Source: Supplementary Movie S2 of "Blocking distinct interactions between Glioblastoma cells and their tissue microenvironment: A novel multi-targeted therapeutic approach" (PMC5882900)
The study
The authors culture patient-derived human glioblastoma cells, either as free-floating clusters of tumour-initiating cells or as differentiated cells grown on a culture surface. They test two drugs alone and together: Disulfiram (DIS), used as an inhibitor of NF-κB signalling, and Carbenoxolone (CBX), used as a gap junction blocker.

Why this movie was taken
It is one of four films of G40-Dif cells (differentiated cells from patient line G40), which were untreated, or given DIS, CBX or both. This one is the DIS-alone condition; the matching experiment in the paper used 1 µM. The cells carry no fluorescent marker; the greyscale image is transmitted light and looks like phase contrast, with bright halos around cell edges. It is a single field, with no panels, printed clock or scale bar. One picture was taken every 10 min for 48 h (288 frames).

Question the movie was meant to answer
Does DIS alone affect the shape, spreading or attachment of these cells over 48 h, and if so, how and when?

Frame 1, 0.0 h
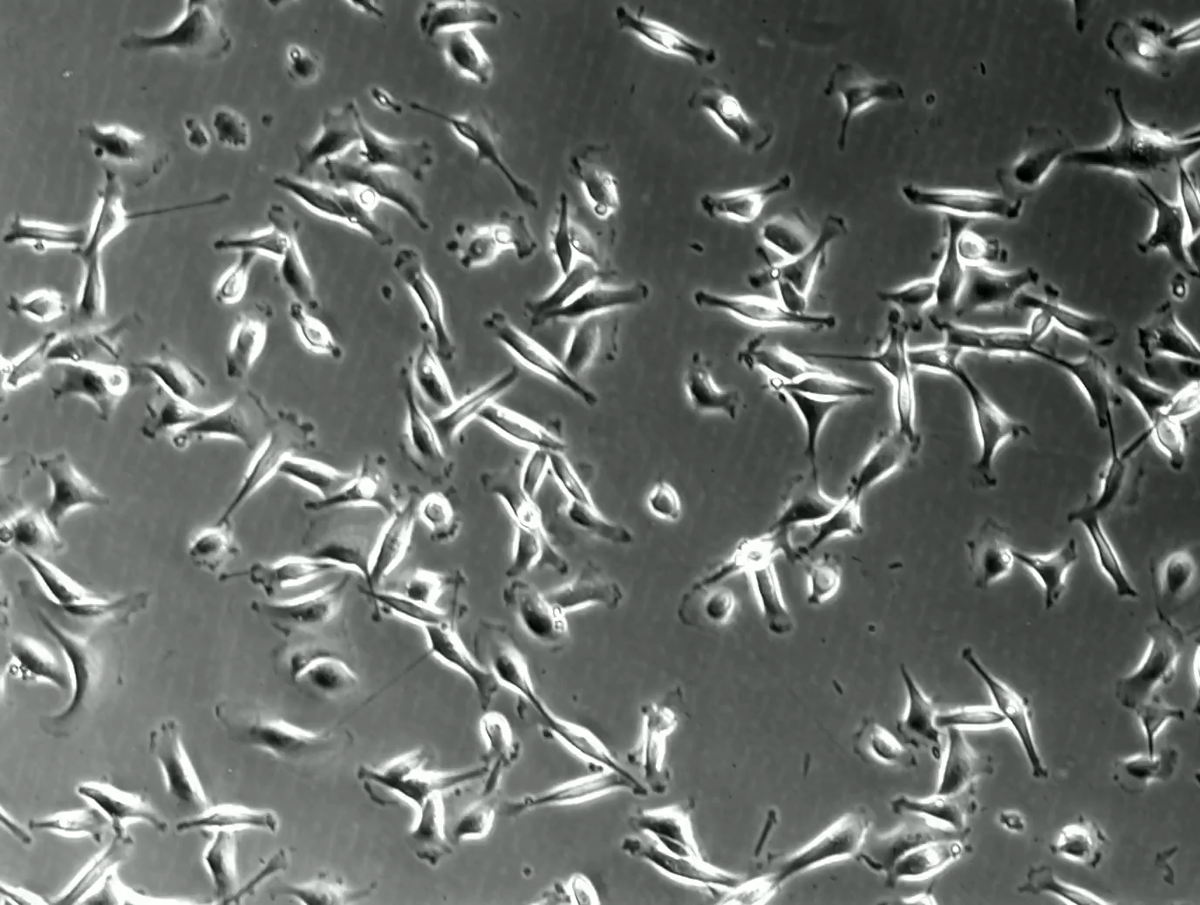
These patient-derived G40-Dif glioblastoma cells live attached to a surface, where their shape reflects a balance of forces. In adherent cells generally, actin polymerisation pushes out lamellipodia, integrin adhesions anchor them, actomyosin contracts the body and pulls in the rear, and microtubules and intermediate filaments support long processes. Touching glioma cells may also couple through connexin gap junctions, but phase contrast cannot show this, nor can it show NF-κB activity.

At the start, most cells are well attached and polarised: spindle-shaped or three-armed, with tapered processes ending in dark, ruffled, fan-like tips that probably grip and explore the substrate. A few spread into broad, flat sheets around the nucleus. The culture is subconfluent, with cells touching end to end in chains and small networks beside open ground they could migrate into. The few compact, bright-haloed cells have little visible spread contact; they could be dividing, poorly attached or dying, and one frame cannot say which.

Disulfiram is used here to suppress NF-κB, which supports survival and inflammatory gene expression in many gliomas, though its metabolites, especially with copper, also disturb aldehyde dehydrogenase and protein turnover. If it undermines adhesion or survival, processes should retract and cells round up or detach; otherwise spreading, migration and division should continue. For now, the population looks largely healthy, giving us the baseline.

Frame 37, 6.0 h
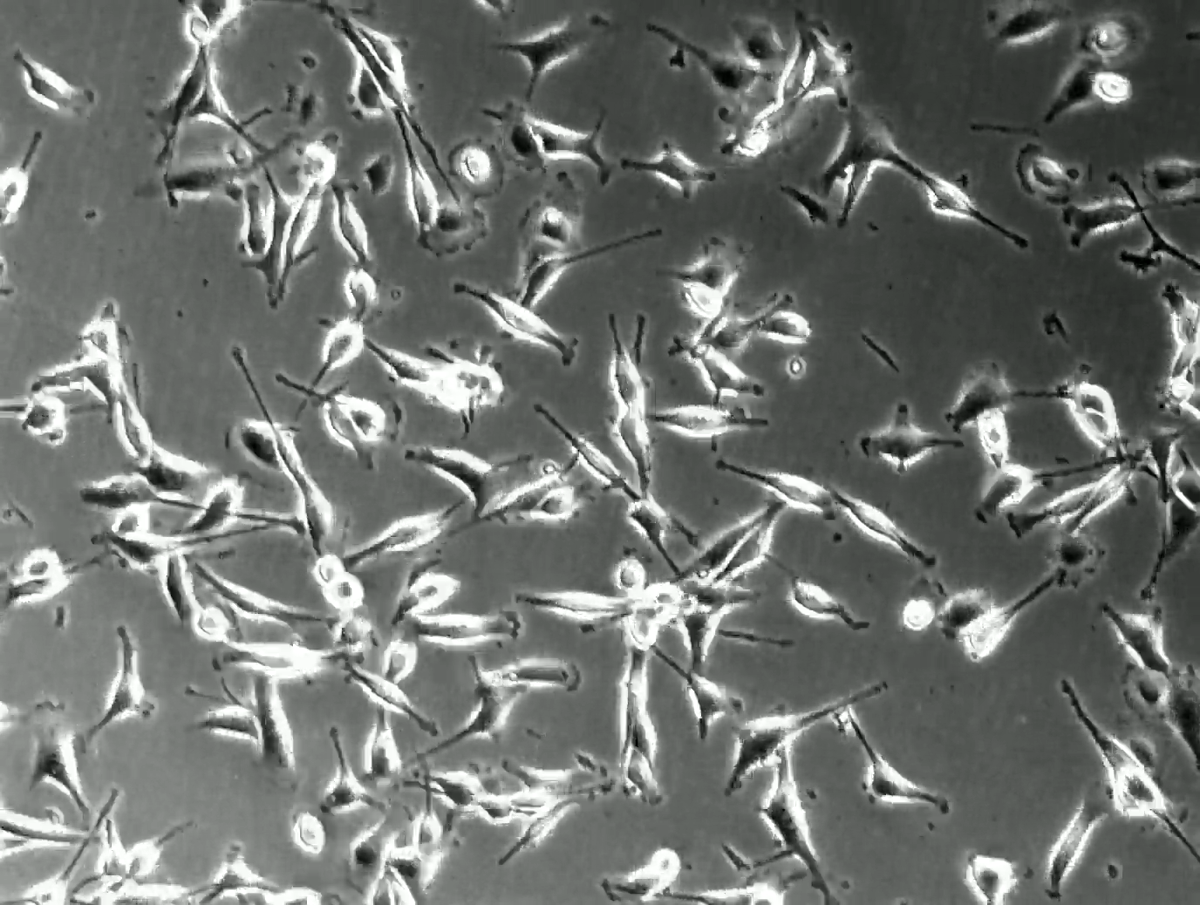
The cells stay attached and highly motile through the first 6 h, so DIS has caused no general loss of adhesion. They remake their network within an hour or so: a long end-to-end chain stands out at 4 h and has broken up by 5 h, which means the contacts are short-lived. This needs adhesions that both form and release, presumably with actin protrusion at the tips and myosin contraction behind. Many cells now carry thin, straight processes, some longer than the cell body, probably leading extensions or tails still stuck as the body moves on. One broad cell keeps an arched lamella and a thin tail for several hours, so spreading is still possible.

Compact, bright cells are somewhat more numerous by 5–6 h. Touching round pairs at 1, 3 and 5 h suggest division, since mitotic cells round up and their daughters respread, but hourly views don't prove it; the single round cells could equally be early stress. Slimmer shapes may be ordinary migration, and only the untreated film could tie them to DIS.

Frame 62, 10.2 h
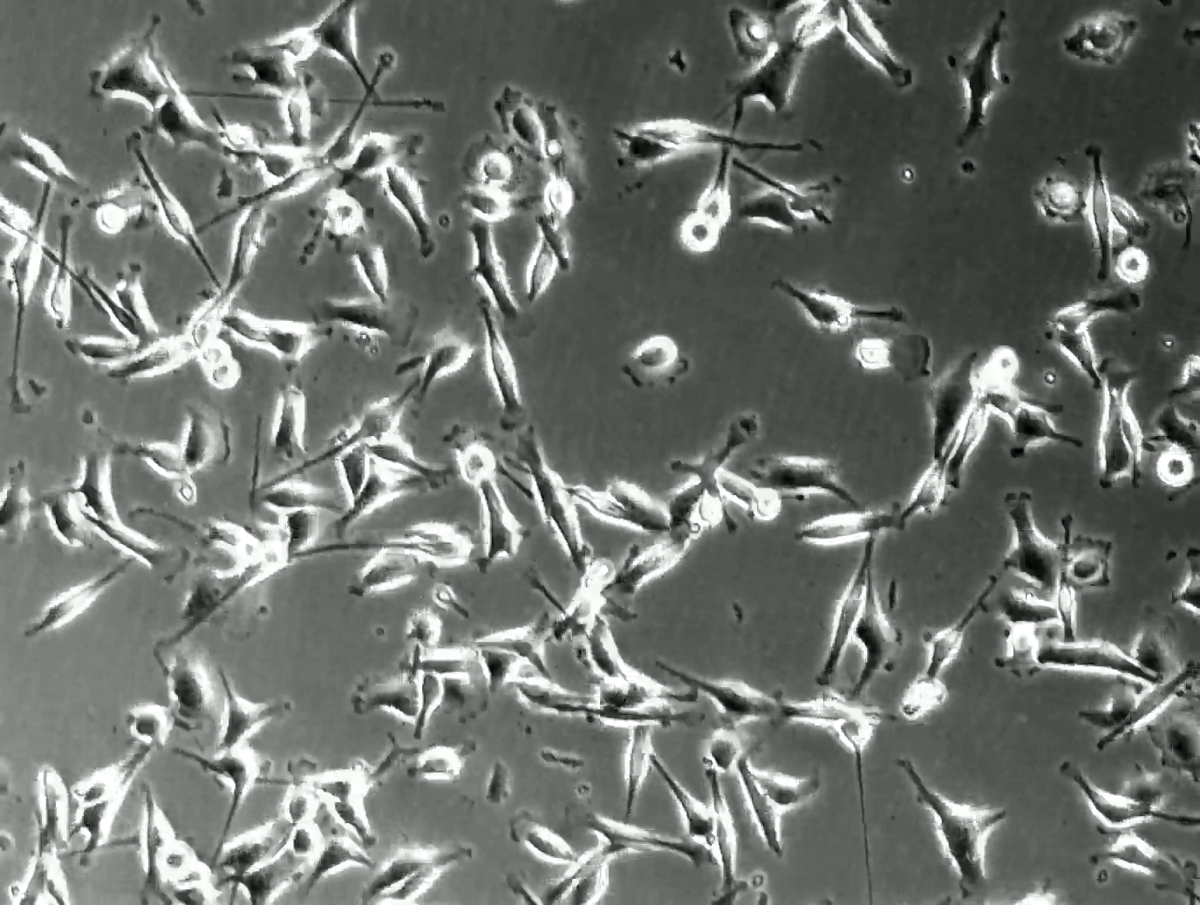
The cells still adhere, polarise and migrate at 10 h, so DIS has not visibly weakened attachment. They redistribute into end-to-end cords and branching clusters, leaving more open ground between them, and the crowded cords suggest relocation more than loss. Transient cell-cell adhesion, or neighbours serving as tracks, could produce this; phase contrast cannot say which, or whether connexin contributes.

One cell enters the clearing at about 9 h and moves several body widths by 10.2 h. At 9.2-9.5 h it has a crescent lamella ahead of its compact body and a thin tail behind, as expected if actin protrusion leads and contraction pulls the body along; it then rounds, flattens and sends out a new lamella within half an hour. Another cell stays stretched and bipolar from about 7 to 8.9 h and is gone 10 min later. A sphere stands near its site from 9.0 h and becomes a two-lobed pair at 10.0 h, probably this cell rounding for mitosis and dividing about an hour later, although a round neighbour could be the source. Straight threadlike processes still extend far beyond some bodies, so long-range anchorage or trailing retraction fibres persist.

Round, bright cells keep turning up, often as touching pairs, but in changing places without steadily accumulating. That turnover fits mitotic rounding and respreading better than progressive DIS toxicity, which weakens the early-stress reading, though some single cells could still be dying.

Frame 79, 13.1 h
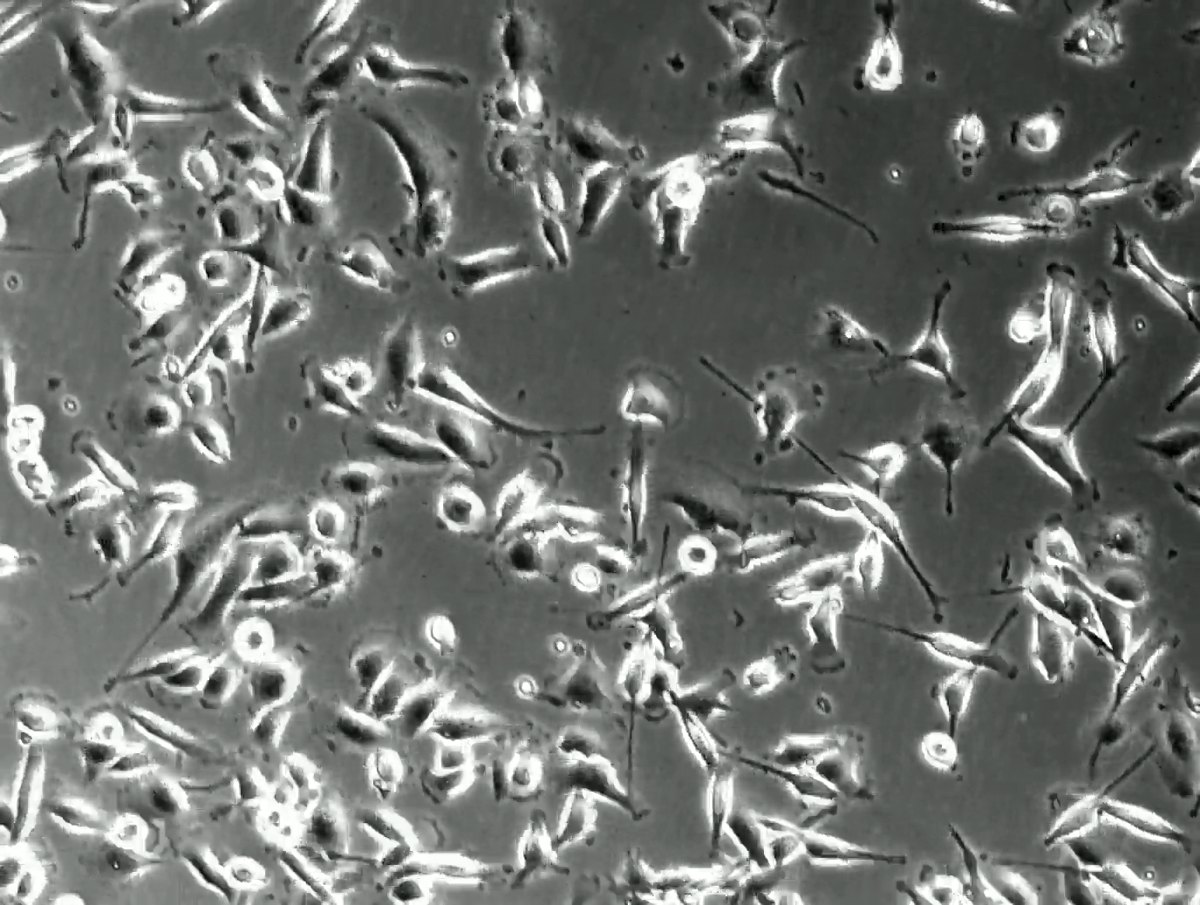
The cells first tighten their network, then let go of it, and many in the crowded lower-left part of the culture shorten. Between about 11 and 12 h, elongated cells link into a mesh through thin processes, so protrusion and contact-making still work under DIS. By 12.6 h these links are coming apart, and by 13.1 h many lower-left cells have compact bodies, with roughly 40% fewer long processes in that region than an hour earlier. The ground they cover does not shrink, staying near 60% of that region, so they seem to trade long processes for short, broad margins more than they give up spread area.

A four-armed cell in the clearing shows the exchange. From 12.5 h it draws in its arms on one side while a thin, fan-like lamella grows out on another, its advancing rim marked by dark spots, and a dark fragment stays behind where an arm was held. Actin-driven protrusion at a new front, with contraction tearing the old rear free, would produce this: the cell changes direction and does not collapse.

Round, bright cells are also more numerous locally, although touching pairs could be daughters. Long bipolar cells persist elsewhere. The number of long processes rises and falls about as much in the untreated film, so this is weak evidence of stress; a DIS effect, a division wave or ordinary fluctuation could all cause it.

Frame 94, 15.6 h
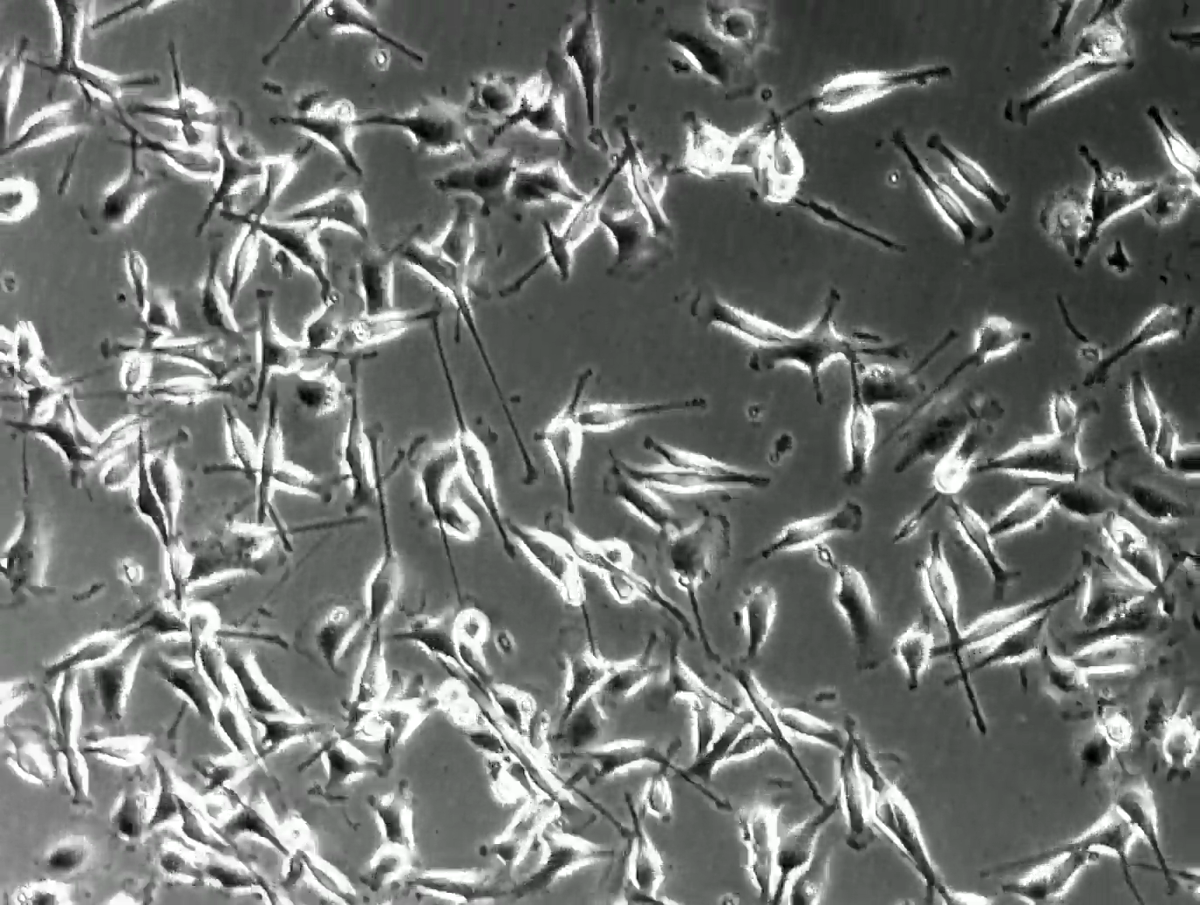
The cells lengthen and repolarise, so the shortening at 13 h was brief rather than the start of detachment. The fan-shaped cell in the clearing widens its thin lamella to a broad sheet by 13.5 h, leaving dark fragments of its old rear behind, and a slender cell occupies its place by 14.2 h. By 13.9 h many compact cells in the crowded lower-left area are spindles once more, and through 15.6 h the population lengthens further into a mesh of crossing, slender cells, with more long processes in that area than before the shortening. Some send straight processes several body lengths into open ground. Such recovery needs renewed actin protrusion and adhesion, with microtubules and intermediate filaments probably supporting the longest processes.

Round, bright cells become fewer. Some probably respread, perhaps as daughters after mitosis, but I cannot trace each one or exclude loss.

This weakens the stress reading: progressive DIS toxicity should not reverse within an hour or so. A local shortening with quick recovery fits ordinary fluctuation or a brief disturbance, perhaps overlapping with divisions, though a transient drug response remains possible. The untreated cells are just as slender at this time and carry about as many long processes, so these shapes are not a DIS effect.

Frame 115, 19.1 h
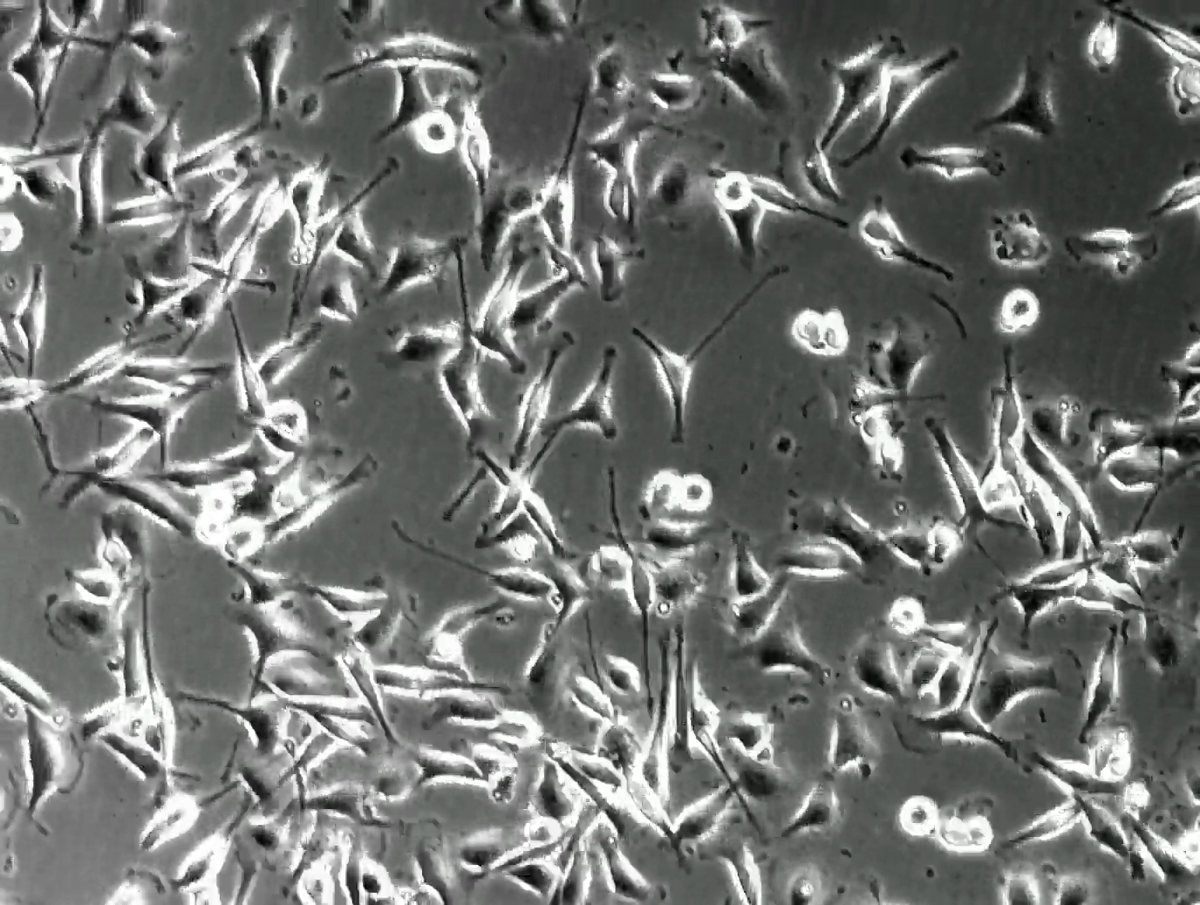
More cells round up and let go of their spread contacts, and some of them are probably dividing. The smooth, ring-like spheres become more common from about 16 h, while most neighbours stay elongated, so this is a change in single cells, unlike the local shortening at 13 h. In the clearing, a single sphere at 18.5 h is probably the cell that appears as a touching pair by 19.1 h, as expected when a mitotic cell completes cytokinesis. More pairs lie nearby.

Not every sphere fits normal mitosis. Near the top, a cell that rounds by 16.1 h stays put and undivided through 19.1 h, and a second stays round from about 17.5 h. Most spheres in this film last well under an hour and a half, so these two may be delayed in mitosis, poorly attached or dying. A granular, knobbly cell at the upper right has barely moved since 15.6 h and is probably unhealthy.

This qualifies my earlier view that round cells do not accumulate. Attachment still holds overall: a three-armed cell keeps a long process across the clearing. In the untreated and CBX films no sphere I could follow stayed round for as long as three hours at comparable ages, so prolonged rounding may be an early DIS effect, but it rests on two cells.

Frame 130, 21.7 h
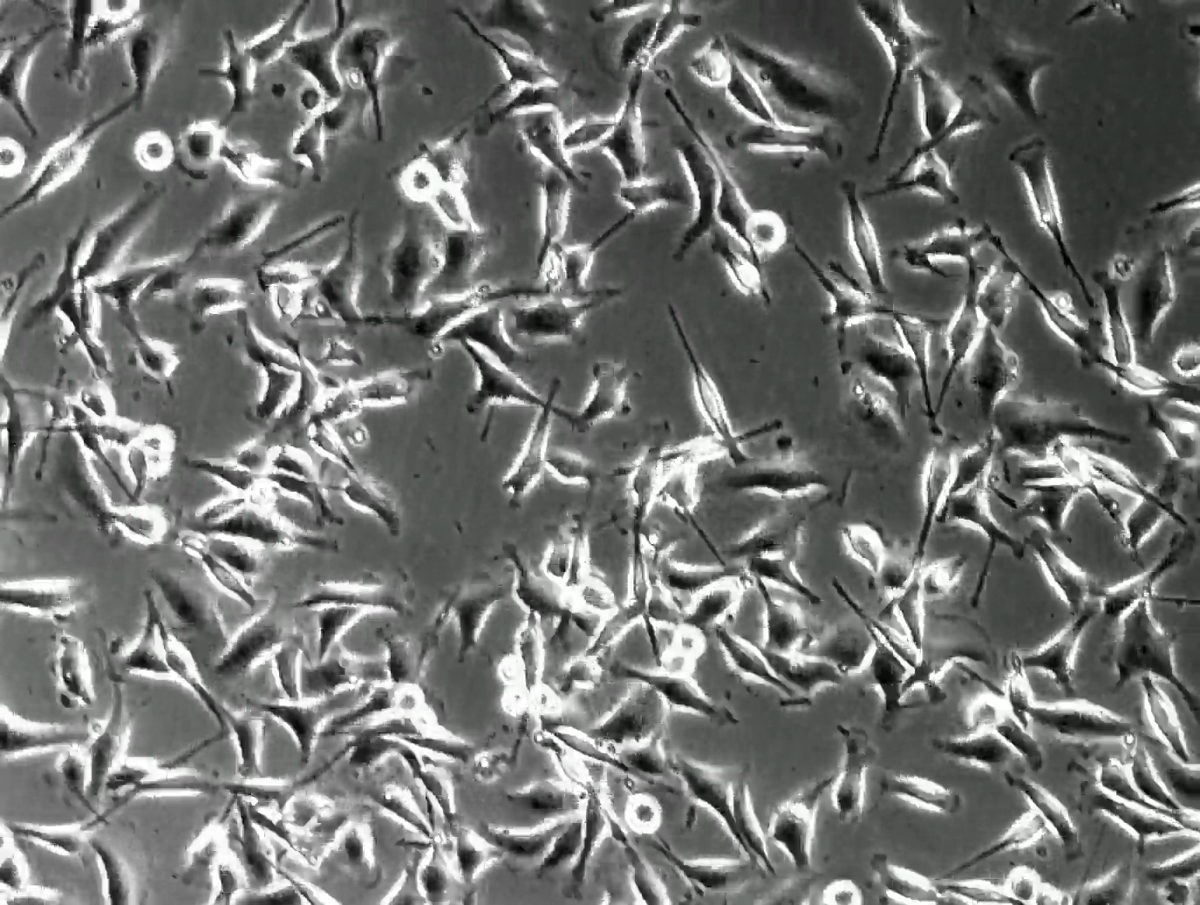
Many of the rounded cells complete a normal-looking cycle of rounding and respreading, so most were probably dividing. A single sphere to the right of the clearing becomes a stacked pair by 19.5 h and has largely lost that form by 20 h. The lobed pair above the clearing flattens by 19.5 h, and elongated cells take its place by 20 h, as expected if daughters rebuild integrin adhesions and push out actin protrusions under DIS.

A minority does not follow this course. Both long-rounded cells near the top remain single spheres through 21.7 h, more than five hours for the left one and four for the right. Neighbours round up, respread and press against the left sphere between 19.4 and 20.6 h, so its apparent partner is another cell and not a daughter. Mitotic delay fits best with their smooth outline: in other glioblastoma cells disulfiram lowers the mitotic kinase PLK1 within a day (PMC3717961), which could hold cells in mitosis, but that is a guess here, and poor attachment is not excluded.

Polarity stays plastic: the three-armed cell in the clearing becomes bipolar by 19.5 h, probably pulls up into a small rounded body at 20.1 h and stretches out again by 20.4 h. New spheres appear on the left, but others respread, so general detachment is still absent.

